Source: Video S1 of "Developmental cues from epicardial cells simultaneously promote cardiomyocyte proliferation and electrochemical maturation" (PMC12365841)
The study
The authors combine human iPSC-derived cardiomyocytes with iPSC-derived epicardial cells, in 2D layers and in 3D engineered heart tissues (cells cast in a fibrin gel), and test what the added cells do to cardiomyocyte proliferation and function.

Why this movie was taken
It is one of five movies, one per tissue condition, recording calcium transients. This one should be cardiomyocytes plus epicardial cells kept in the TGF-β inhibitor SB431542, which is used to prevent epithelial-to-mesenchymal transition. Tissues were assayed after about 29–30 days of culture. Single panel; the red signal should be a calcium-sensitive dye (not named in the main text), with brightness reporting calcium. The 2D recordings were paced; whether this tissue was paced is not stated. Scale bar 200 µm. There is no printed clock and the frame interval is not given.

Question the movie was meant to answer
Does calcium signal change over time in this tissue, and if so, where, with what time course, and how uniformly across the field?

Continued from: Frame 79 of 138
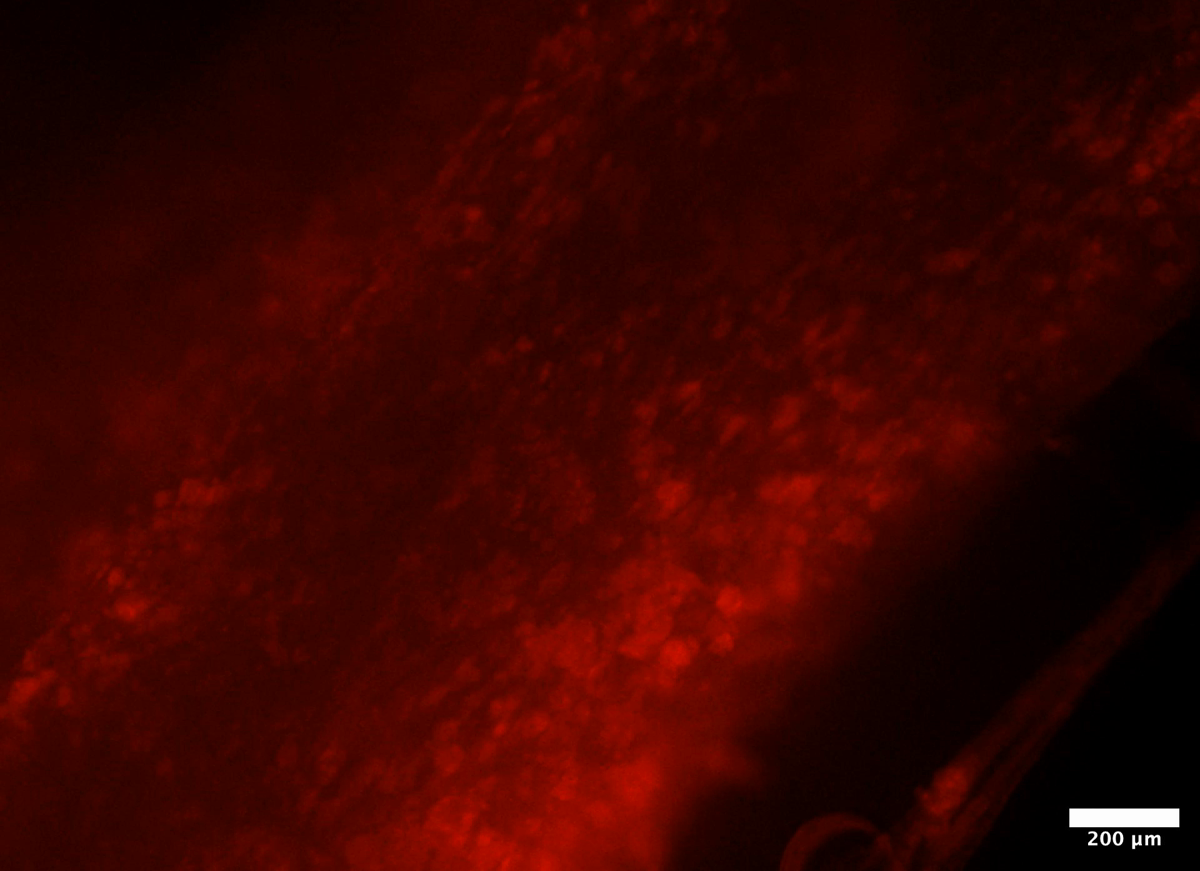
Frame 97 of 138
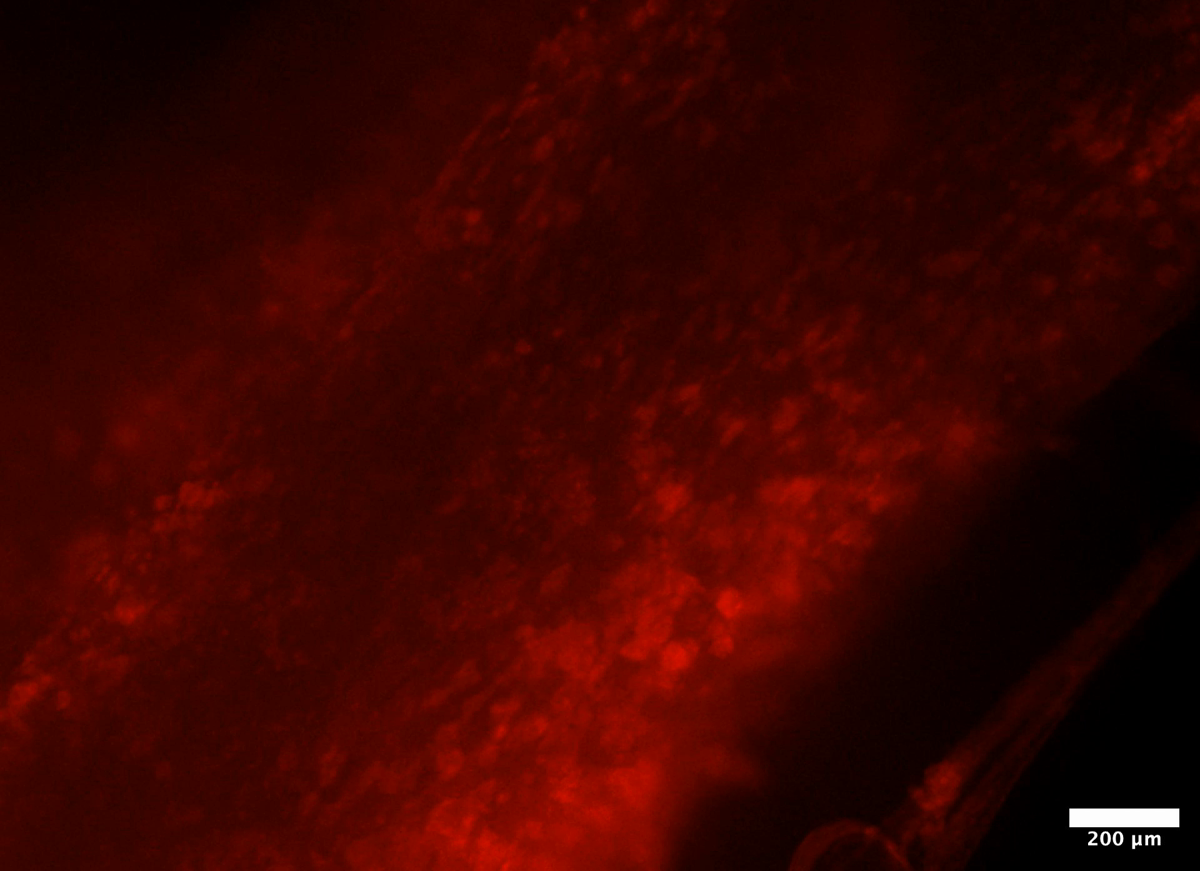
The cardiomyocytes keep up the same shared calcium cycle, with three more transients and no sign that release is fading. The dye signal falls to a low, climbs over about three frames to a peak, and has begun to decline again, so the dimmer current frame reflects clearance under way and not lost signal. The low-to-peak swing still spans the margin, interior and far-side bands, and no visible region drops out or clearly leads. Cells in the strip still move about 6 µm in each beat and return.

The cell cluster on the separate strand changes by only about 5% in a beat, against nearly 20% in the neighbouring margin, and no more than the stray light in the gap between them. That favours a tissue calcium signal over a pulsing lamp, which should scale both, and the cluster may hold few active cardiomyocytes.

The cluster creeps about 14 µm further and the loop shifts by a similar amount, but nearly all of this is over by about frame 88. The strand has probably relaxed close to a new resting shape, separately from the main tissue's beat.

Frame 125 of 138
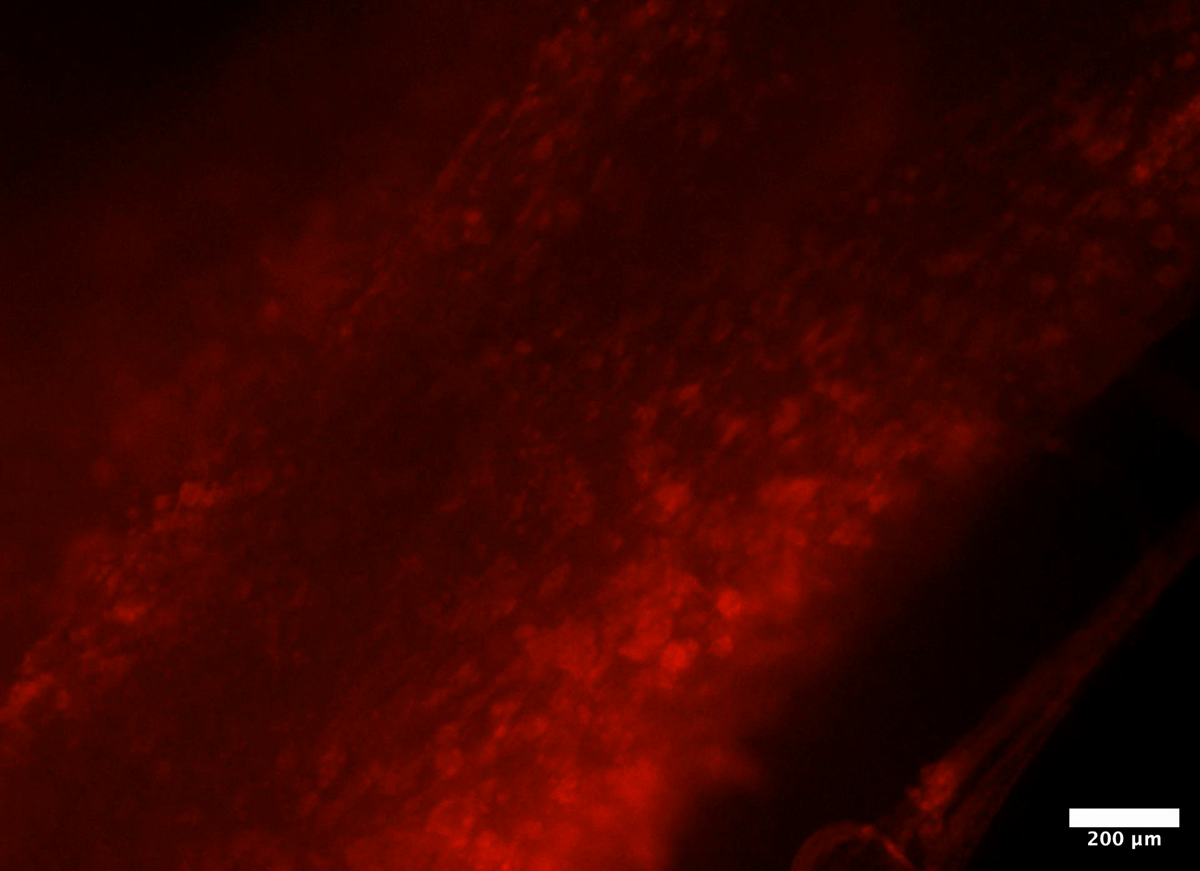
The cardiomyocytes are still running the same shared calcium cycle late in the recording, with four more evenly spaced transients, so release and reuptake have probably held steady over many beats. In the latest one, dye signal sinks to a low, climbs over about three frames to a short plateau and is falling again now, which makes the current frame dimmer than the last without any loss of function. Margin, interior and far-side bands follow together, with no visible leader or silent patch. The upstroke remains steeper than the decline, as expected for fast release and slower clearance.

The loop and separate strand nearly hold their positions, with only about 5 µm of slow drift in the cluster, so the strand has mostly settled. Cells of the main strip return to their places after each contraction.

A rhythm this regular suggests external pacing. The study's other four tissue movies repeat at the same interval, 6.9 frames, which independent spontaneous pacemakers would hardly do. If all cells are stimulated at once, their near-synchrony says less about gap-junction coupling. The rhythm cannot show what SB431542 contributes.

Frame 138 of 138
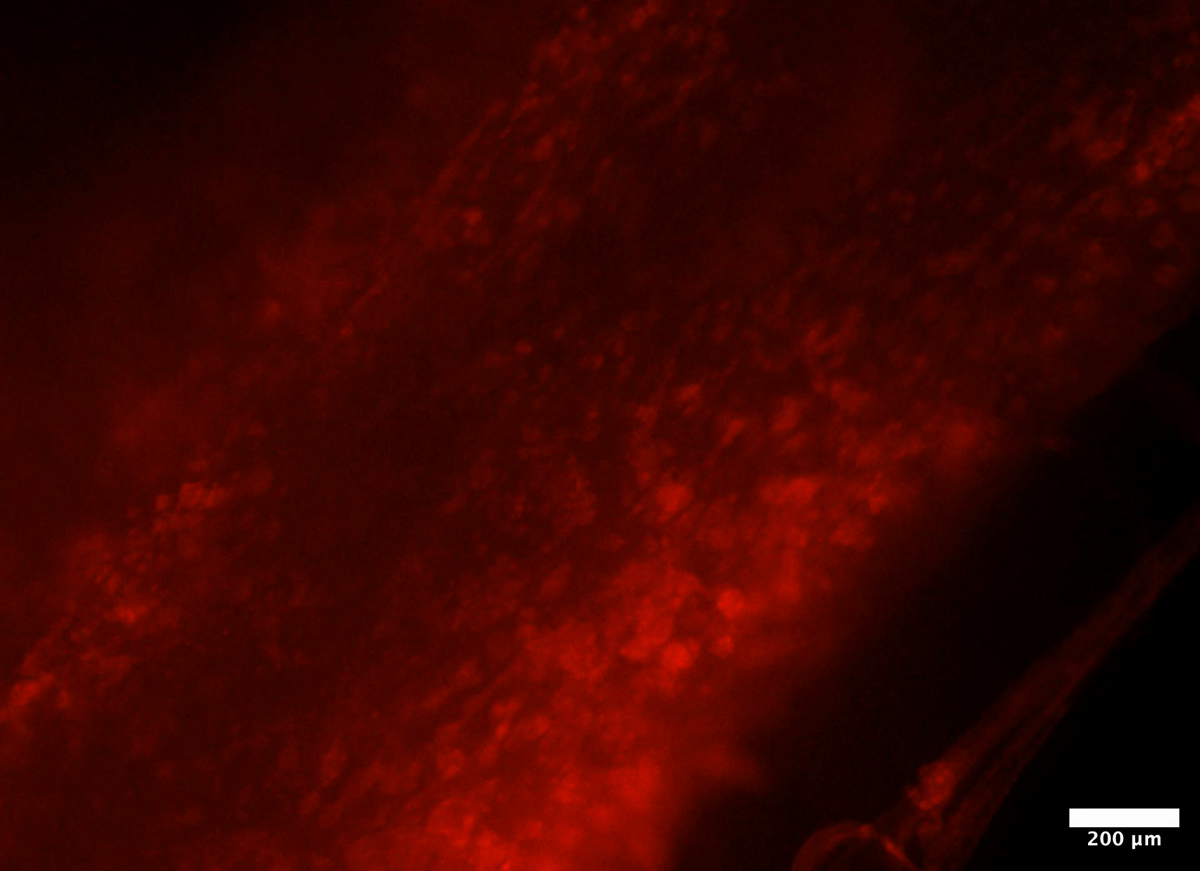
The cardiomyocytes finish the recording in the same shared calcium rhythm, with release and reuptake still balanced from beat to beat. In the last cycle the dye signal sinks to a low, climbs over roughly three frames to a short plateau, and is falling again as the movie ends. Margin, interior and far-side bands move together, with no silent patch. Over the whole run the brightest margin changes perhaps a quarter of a frame later than the interior, which could be conduction, slower local kinetics or motion of bright cells. Near-synchrony fits either fast spread through gap junctions or stimulation of all cells at once.

The cell cluster on the separate strand again varies less than the nearby margin, which weakens the pulsing-lamp explanation and suggests few actively cycling cardiomyocytes there. The strand and loop nearly hold their places. Cells in the main strip still travel about 6 µm in each beat, as they did at the start, so contraction is small but clear and does not fade.

Overall, calcium changes rhythmically and nearly uniformly over 20 beats, one every 6.9 frames. The rate in seconds and any effect of SB431542 cannot be judged from this movie alone.

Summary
In cardiomyocytes, an action potential normally admits calcium through L-type channels and triggers sarcoplasmic reticulum release. SERCA and the sodium-calcium exchanger then clear it, while gap junctions synchronise neighbours. The dye signal here fits repeated calcium cycling of that kind. It was lowest at frame 2, rising at 3 and 4, near its peak at 5 and 6, and falling by 8. Twenty such cycles follow one another, 6.9 frames apart, without fading. The upstroke is steeper than the decline: 10–90% of the rise takes about two frames and 90–10% of the fall about two and a half, and the largest one-frame rise is twice the largest one-frame fall. The tissue contracts with each cycle. Its cells travel a small closed path about 6 µm across, keep their order and return, and this movement does not weaken.

The separate strand behaved differently. It drifted only slowly until frame 67, then jumped within one frame and formed a loop. Its cell cluster sprang most of the way back in about three frames, crept until about frame 88, and then drifted slowly. The main tissue kept its rhythm, phase and cell positions through this event, so a cut in the recording is unlikely.

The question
Largely answered. Calcium signal does change over time, as a regular rise and fall of roughly a quarter above its low, in the margin cells, the interior and the far-side bands together. No region dropped out. The bright margin runs perhaps a quarter of a frame late, which could be conduction, slower kinetics or motion of cells carrying a non-ratiometric dye. The strand's cell cluster barely cycled. External pacing is likely, because the study's other four tissue movies repeat at the same 6.9-frame interval. Synchrony under pacing is weaker evidence for gap-junction coupling. A pulsing lamp is very unlikely, because the swing differs between places of equal brightness and the strip moves with each cycle. No frame interval is given, so the rate and times in seconds remain unknown, and one condition cannot show what SB431542 or epicardial cells contribute.

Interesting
First, the strand gave way between frames 67 and 68, recoiled, crept for roughly 20 frames and gained a loop nearly 200 µm wide. This looks like release of stored tension followed by viscoelastic recoil, probably from a slipped or broken branch. I am confident of the sequence, less so of the cause. Laser-cutting similar strands would test tension.

Second, the strand's cell cluster changed by about 5% per beat against nearly 20% in the margin, and no more than the stray light in the gap. It may contain mostly epicardial-derived cells, or cardiomyocytes uncoupled from the main tissue. I am fairly confident that it cycles little, not why. Troponin T, WT1 and connexin 43 staining would separate these.

Third, the calcium swing was modest against a persistently bright background. Non-cycling cells, raised diastolic calcium or out-of-focus dye could each contribute. I am moderately confident of the modest swing, not its cause. Confocal imaging with a ratiometric indicator, plus caffeine to empty the sarcoplasmic reticulum, would help, and a contraction blocker would show how much motion adds.

